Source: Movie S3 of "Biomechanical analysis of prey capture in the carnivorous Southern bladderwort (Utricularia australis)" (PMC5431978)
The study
The authors film single traps (bladders) of the aquatic carnivorous plant Utricularia australis together with live water fleas, Ceriodaphnia dubia, a natural prey species, and track the movements of animal and trap. A set trap is deflated, with lower pressure inside than outside. A flexible trapdoor carrying trigger hairs closes its entrance; antennae and bristles surround the entrance.

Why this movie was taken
It is event 3 of 14 recorded encounters. A cut leaf fragment with one empty trap was glued to a hollow needle in a small water-filled cuvette, and animals were added by pipette. Single greyscale side view through a stereo microscope, no stain or fluorescent marker. Recorded at 10,000 frames per second (0.1 ms per frame; 83 frames, about 8 ms), played at 10 frames per second. No clock or scale bar is printed; the animal measures about 0.46 by 0.29 mm and the trap entrance is about 0.37 mm high. In the first frame the animal appears to be the dark body at right, outside the trap. The paper's figures show entrances facing left, so they may be mirrored relative to this file.

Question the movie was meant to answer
How do the animal, the trapdoor and the trap body move during an encounter, and how are these movements related in time?

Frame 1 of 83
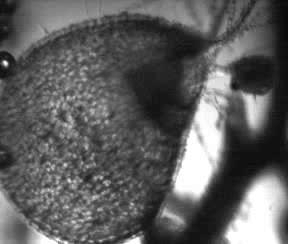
The bladder is a spring-loaded suction trap poised to fire. In Utricularia generally, wall glands pump water out of the lumen, so the elastic walls are drawn inward and store energy, while the trapdoor, bulging outward and braced against a threshold, holds back the pressure difference. Deflection of its trigger hairs is thought to make the door buckle inward; water then rushes in as the walls spring back, and the door recloses. The recording asks in what order animal, door and trap body move, and so whether the prey swims in or is carried by the flow.

Here the trap still appears set. The thin, cell-patterned wall of the bladder encloses the lumen at left, and the mottled tissue just inside the entrance is probably the closed door, with no open passage visible beside it. Antennae sweep outward above the entrance. The water flea is wholly outside, its opaque body close in front of the door; the small dark spot on its trap-facing side is probably its eye, which would put the head toward the trap. A fine appendage, either its swimming antenna or one of the plant's hairs, spans the gap, so contact with a trigger is possible but not shown. The wall's inward curvature faces the camera in this side view, so stored suction is inferred from the preparation.

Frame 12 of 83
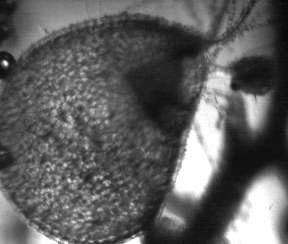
Nothing has fired in these first 1.1 ms. The door still seals the entrance, with its mottled tissue in the same place and no gap opening along its edge. The bladder outline has not shifted, so there is no sign of the walls releasing their stored energy. The water flea also holds its position, with the probable eye the same distance from the entrance, which argues against any appreciable suction flow so far.

The appendage bridging the gap looks slightly more bowed by the end, but this is barely above the frame-to-frame variation, so neither a stroke nor a push on a trigger hair can be claimed. The animal's stillness does not mean it is inactive: at an ordinary swimming speed of a few millimetres per second, it would travel only a few micrometres in this time, hardly visible here. The interval therefore gives a baseline against which to time the first movement of door, wall or prey.

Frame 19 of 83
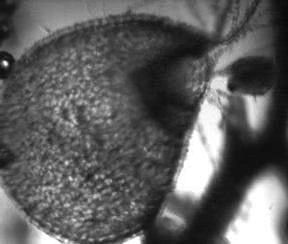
The trap has been triggered and fires. At about 1.2–1.4 ms a thin curved hair in the gap, probably a trigger hair because it meets the door surface, swings toward the lower rim at roughly 16 µm per 0.1 ms and is lost from view. The water flea's body is still at rest, so one of its limbs may have pushed the hair, or the hair may already be carried by a door starting to give way; the contact is not resolved.

The door tissue follows between about 1.4 and 1.6 ms: its straight inner margin blurs and swells into a dome about 100 µm deeper in the lumen. This fits the door buckling from convex to concave, the step that precedes its swinging open in *Utricularia* (PMC4717191), though no open passage is visible yet.

The trap stirs in the same 0.1 ms as the door, and the prey about 0.1 ms later. By 1.8 ms the entrance and upper wall have lunged about 40 µm toward the animal, while the rear of the bladder lifts, so the trap rocks about its nearly still mount. The probable eye has moved about 25 µm inward, reaching roughly 0.1 m/s, far beyond ordinary swimming. Water drawn in by the buckling door and first inflow probably pulls the prey, and the lunge is probably recoil from accelerating that water.

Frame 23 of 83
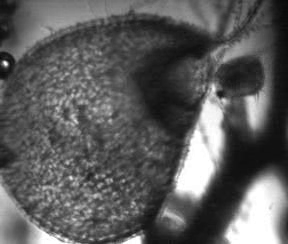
Suction now dominates: inflow is carrying the water flea into the mouth of the trap. Between 1.8 and 2.2 ms the animal travels roughly 80–110 µm, with its steps tending to lengthen, so its speed rises to about 0.2–0.35 m/s. This fits water speeding up as it converges on the entrance, and strengthens the case that the prey is pulled rather than swimming. The animal's leading edge reaches the rim, but its body is still outside.

The animal also pivots as it comes in: the probable eye swings down beneath its front while its rear tilts upward. An uneven pull across the body, or contact with the rim, could cause this turn. The bridging appendage disappears between animal and door.

The upper rim and antennae creep only about 20 µm further toward the prey, so the animal now supplies most of the closure. The rounded dome persists inside the entrance, fitting an inwardly buckled door, but the opening itself is hidden.

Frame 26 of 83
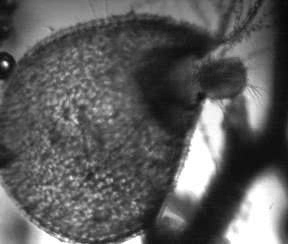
The trap is now swallowing its prey: the front of the water flea has crossed the entrance plane, and its body is still accelerating. The animal advances roughly 130–155 µm in 0.3 ms, with each step longer than the last, so its speed climbs from about 0.35 to 0.6 m/s. The trap probably still holds enough suction to keep speeding up the inflow.

The probable eye reaches the lower rim and slips just inside it, while the front covers part of the mottled tissue. The rear levels out from its earlier tilt, as if the flow or the rim is aligning the body with the entrance. Fine bristles fan out behind the animal, perhaps because they lag in slower water farther from the mouth, though an active limb stroke is possible.

The rim and antennae barely move now, so the trap's lunge has largely ended. The dome persists; with the front already past the rim, the doorway must be at least partly open, though its free edge remains hidden.

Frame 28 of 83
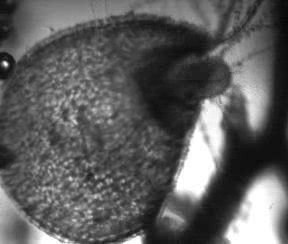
The trap has now engulfed more than half of the water flea, and the animal's acceleration ends. Its rear advances about 120 µm in 0.2 ms, at roughly 0.65 m/s in the first step and 0.55 m/s in the second. Suction may be waning, or the body, nearly as tall as the entrance, may now partly plug it.

The trap's lunge also turns. After coming to rest about 60 µm forward of its set position, the bladder starts to draw back, by nearly 10 µm by the end of the interval. Recoil should reverse when the incoming water stops speeding up, so this fits the change in the prey's motion, although elastic rebound on the trap's stalk could add to it.

The probable eye passes the lower rim and fades into the dark throat, supporting head-first entry. The animal's front darkens the lower and central part of the dome first, leaving a thin paler crescent above and ahead of it. This fits prey passing beneath a door hinged at the upper rim and folded inward, though an overlapping view of door and animal could look similar.

The fan of bristles that travelled with the animal's rear is no longer resolved, perhaps drawn in close behind the body.

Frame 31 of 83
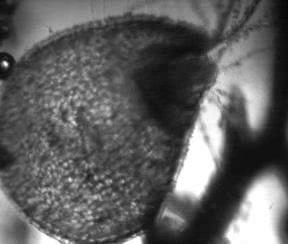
The trap has nearly finished engulfing the water flea, but its inflow no longer carries the animal as fast. The rear advances about 90–140 µm in 0.3 ms, roughly 0.3–0.5 m/s, compared with a peak near 0.65 m/s. Only a short, rounded cap remains outside the entrance. The animal's body may be rubbing on the rim and partly blocking the flow, or suction may be waning.

The bladder meanwhile keeps drawing back from its lunge, by a further 10–15 µm, so it has lost about 20 µm of its roughly 60 µm advance. This backward recoil during the animal's slowing supports a real drop in inflow rather than a tracking error.

The body merges with the dark throat and the pale crescent fades. The throat's inner margin barely changes, so neither the animal's front nor the door's free edge can be followed, and reclosure is not visible.

Fine filaments at the lower rim hold their place relative to the rim as the body slides past. These are probably the trap's own bristles, distinct from the fan that travelled with the animal.

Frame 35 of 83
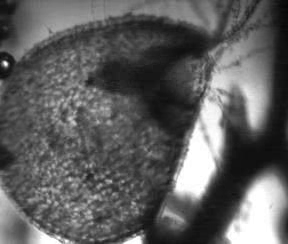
The trap has now taken in the whole water flea and shoots it from the throat into the lumen. The animal's rounded rear draws level with the entrance and passes inside within about 0.2 ms. Its dark front then bursts out of the throat as a narrowing wedge, reaching some 350–400 µm beyond the throat's inner margin. A dark spot at its tip, probably the eye and so a sign of head-first entry, covers about 130 µm in the last 0.1 ms, or roughly 1.3 m/s. This is the fastest prey motion so far, close to the 1.5 m/s reported for inflowing water in *U. inflata* (PMC4717191). Suction was therefore not exhausted, and the slowing at the rim was probably a brief plug that ended once the body was through.

The bladder answers: its backward drift stops and it edges forward again by about 4 µm, as expected if water and prey are again being accelerated inward. The cell pattern of the wall facing the camera has also been changing steadily since firing, more than the rocking explains. This fits lateral walls springing outward along the viewing axis, though their depth is not measured.

Behind the animal, a pale rounded area with a striped band appears just inside the rim. This could be water filling the vacated, still-open throat, or door tissue uncovered or starting to return; no free edge is resolved, so closure cannot be claimed.

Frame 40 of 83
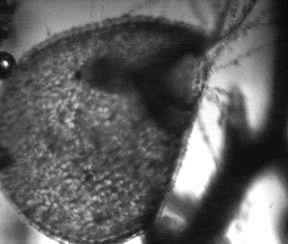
The trap abruptly brakes its prey inside the lumen. The water flea's front continues inward by about 65 µm in the first 0.1 ms and about 30 µm in the next, and then almost stops. It drops from roughly 1.3 m/s to below 0.1 m/s within about 0.3 ms. The incoming jet has probably weakened, although drag from surrounding water, contact with the hidden door or throat, or movement along the viewing axis could also explain the stop.

The distinct dark spot stays with the animal's leading tip, strengthening its identification as the eye and therefore head-first capture. The tip also rises by about 50 µm toward the upper wall as it slows.

Meanwhile, the whole trap draws back by about 20–25 µm, opposite to the initial lunge and at the time the prey brakes. Recoil as the water decelerates could cause this second backward step, as could elastic rebound on the stalk. The pale area and striped band behind the animal change little, so the prey has slowed without visible evidence that the door has reclosed.

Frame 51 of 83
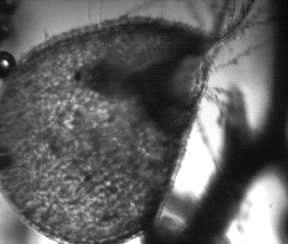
The trap has finished its fast intake stroke, and the prey now sits almost still inside. Over 1.1 ms the water flea's eye makes no further inward progress and sinks by only about 10 µm, while the bladder draws back another 10 µm or so until about 4.3 ms and then stops. From first movement to rest, capture took about 2.3 ms. This lasting halt makes movement along the viewing axis a less likely reason for the earlier braking.

The trap itself has not finished relaxing. The cell pattern of its wall facing the camera keeps changing, more slowly than before, and the upper outline sinks by a further 10–15 µm. Both fit side walls still bulging outward, so some weak inflow may continue and the prey's rest need not mean that pressures have equalised. In *U. vulgaris*, the door recloses while a pressure difference remains (PMC4717191).

Behind the animal, the pale rounded area sharpens. From about 4.3 ms its inner margin starts to retreat toward the entrance in its upper and middle parts, by up to about 40 µm, while the lower part stays in place. This fits a door hinged at the upper rim beginning its slow return, but no free edge is seen, so reclosure is not shown.

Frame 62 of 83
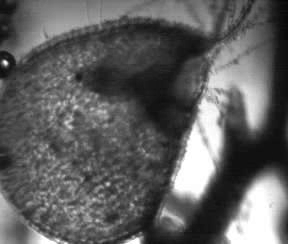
The prey is inside and the trapdoor is probably swinging back. Over these 1.1 ms the inner margin of the pale dome behind the animal retreats toward the entrance by about 30–50 µm in its upper and middle parts, but by 10 µm or less at its lower end. The striped band inside it loses contrast and the area becomes smoother toward the upper rim. A door unfolding from its hinge downward would look like this, nearly 5 ms after firing began. The slow pace fits *U. vulgaris*, in which the door takes several milliseconds to return after opening within half a millisecond (PMC4717191). A shift in the tissue's tilt or focus could look similar, and without a visible free edge meeting the threshold, a seal cannot be claimed.

The bladder's own relaxation fades out. Its upper outline sinks only about 5 µm more, and the wall facing the camera almost stops changing after about 5.3 ms. The water flea's eye stays within about 5–10 µm of its resting place, so there is no sign of renewed inflow. The animal's stillness does not show that it is held or stunned, since its own swimming would barely register in so short a time.

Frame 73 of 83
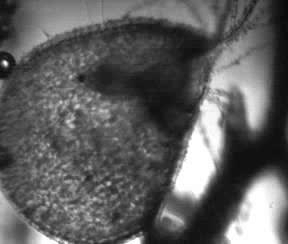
The trapdoor now probably completes its return across the entrance. The retreat of the dome's inner margin, gradual until about 6.3 ms, quickens sharply: its middle and lower parts move another 65–75 µm outward in about 0.3 ms, roughly three to ten times faster than just before. A narrow, mottled band resembling the door at the start remains just inside the rim. A slow swing ending in a quick final step, about 5 ms after firing began, fits a flexible door passing from its inward-buckled shape back to its outward bulge, and makes the focus shift I considered earlier less likely. The free edge and threshold stay hidden, so a watertight seal is unproven.

Just as the door settles, from about 6.6 ms, the bladder rocks forward again, its upper part moving about 15–20 µm toward the mouth side. The door's movement and the end of any residual inflow coincide with this, but elastic rebound on the stalk is also possible.

The water flea's eye shifts about 15 µm in the same direction and at the same time, so the animal is mostly carried with the trap rather than flushed back toward the mouth. A closed door would not mean the trap is reset, because pumping water out takes far longer.

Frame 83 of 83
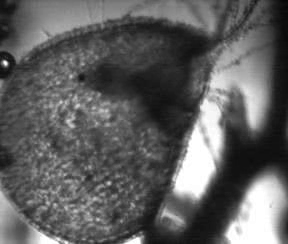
The trap has come to rest, with its prey enclosed and the door probably back across the entrance. Over this last 1.0 ms the narrow mottled band stays just inside the rim, with no further movement of its inner margin beyond measurement error. The door's return thus ended in a stable shape, supporting reclosure over passing flutter. The free edge is still hidden, so a seal remains unproven.

The bladder's second forward rocking adds only about 4 µm, peaks near 7.6 ms and begins to ease back. The water flea's eye stays in place within a few micrometres, so neither inflow nor backflow is evident.

Across the encounter, a probable trigger hair swung first, the door tissue buckled about 0.2–0.3 ms later, and the trap's lunge and the prey's acceleration began with or within about 0.1 ms of that buckling. Prey intake ended about 2.3 ms after the door moved. The door began to return roughly 0.5 ms after the prey stopped and needed about 2.4 ms to do so. In *U. vulgaris*, pumping then restores the set state over about 15–30 min (PMC4717191), far beyond this recording.

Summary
The bladder is a suction trap: its walls store elastic energy, its door holds back the pressure difference, and opening releases a burst of inflow. The trap stayed set for about 1.2 ms with the water flea just outside. A thin hair at the door, probably a trigger hair, then swung at 1.2–1.4 ms, and between 1.4 and 1.6 ms the door tissue domed inward. The trap lunged toward the animal and the animal began to move inward with, or within about 0.1 ms of, this buckling. Inflow took the animal to the rim by about 2.2 ms, pivoting it on the way, and pulled it head-first past the entrance at up to about 0.65 m/s. It slowed at the rim, then shot into the lumen at about 1.3 m/s by 3.4 ms and stopped by about 3.8 ms. The bladder lunged about 60 µm, then drew back in two steps. Its walls seemed to keep relaxing until about 5.3 ms. The door probably swung back gradually from about 4.3 ms, finished with a quick step at 6.3–6.6 ms, and then held still to 8.2 ms. Resetting by pumping lies beyond the recording.

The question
The movie answers this largely, to about 0.1–0.2 ms. A probable trigger hair moves first (frames 13–15). Door tissue deforms (frames 15–18) as the trap starts its lunge (from frame 15), and the prey follows (from frames 16–17). Prey speed rises until frame 27 while the trap nearly stops (frames 23–26), so the animal is drawn in rather than swimming in. The trap reverses after frame 26, pauses and edges forward as the prey speeds up again (frames 32–35), and draws back as the prey brakes (frames 35–44). Probable door return runs from about frame 43 to frame 67, and a second, smaller forward rocking follows it (frames 67–77), carrying the prey along. What touches the hair, the door's free edge and its sealing are not resolved. Wall expansion is inferred only from the changing cell pattern of the facing wall and the sinking upper outline.

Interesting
First, door return is a slow process with a quick end. The dome's margin retreats from the upper part downward for about 2 ms, then its middle and lower parts cross the last 65–75 µm in about 0.3 ms. I am fairly sure of this course, less of its cause. An elastic door working against fading inflow and then snapping to its outward shape would fit. Filming the door in section, with and without prey, would test it.

Second, the trap's recoil follows the prey's speed. The prey slowed near the rim (frames 27–31) and sped up again inside, and the bladder drew back, then paused and edged forward, at those times. A body almost as tall as the entrance could briefly plug it. The agreement of two independent motions makes the dip credible, but elastic swinging on the stalk is not excluded. Graded beads with flow tracers, and empty firings on the same mount, would separate the two.

Third, the prey's head rises toward the upper wall while it brakes from about 1.3 to below 0.1 m/s in 0.3 ms, an average of roughly 400 g. The path is fairly certain; its cause is not. The jet may curve inside the lumen. Tracer particles, two orthogonal cameras and survival checks could reveal the flow and whether such forces harm prey.

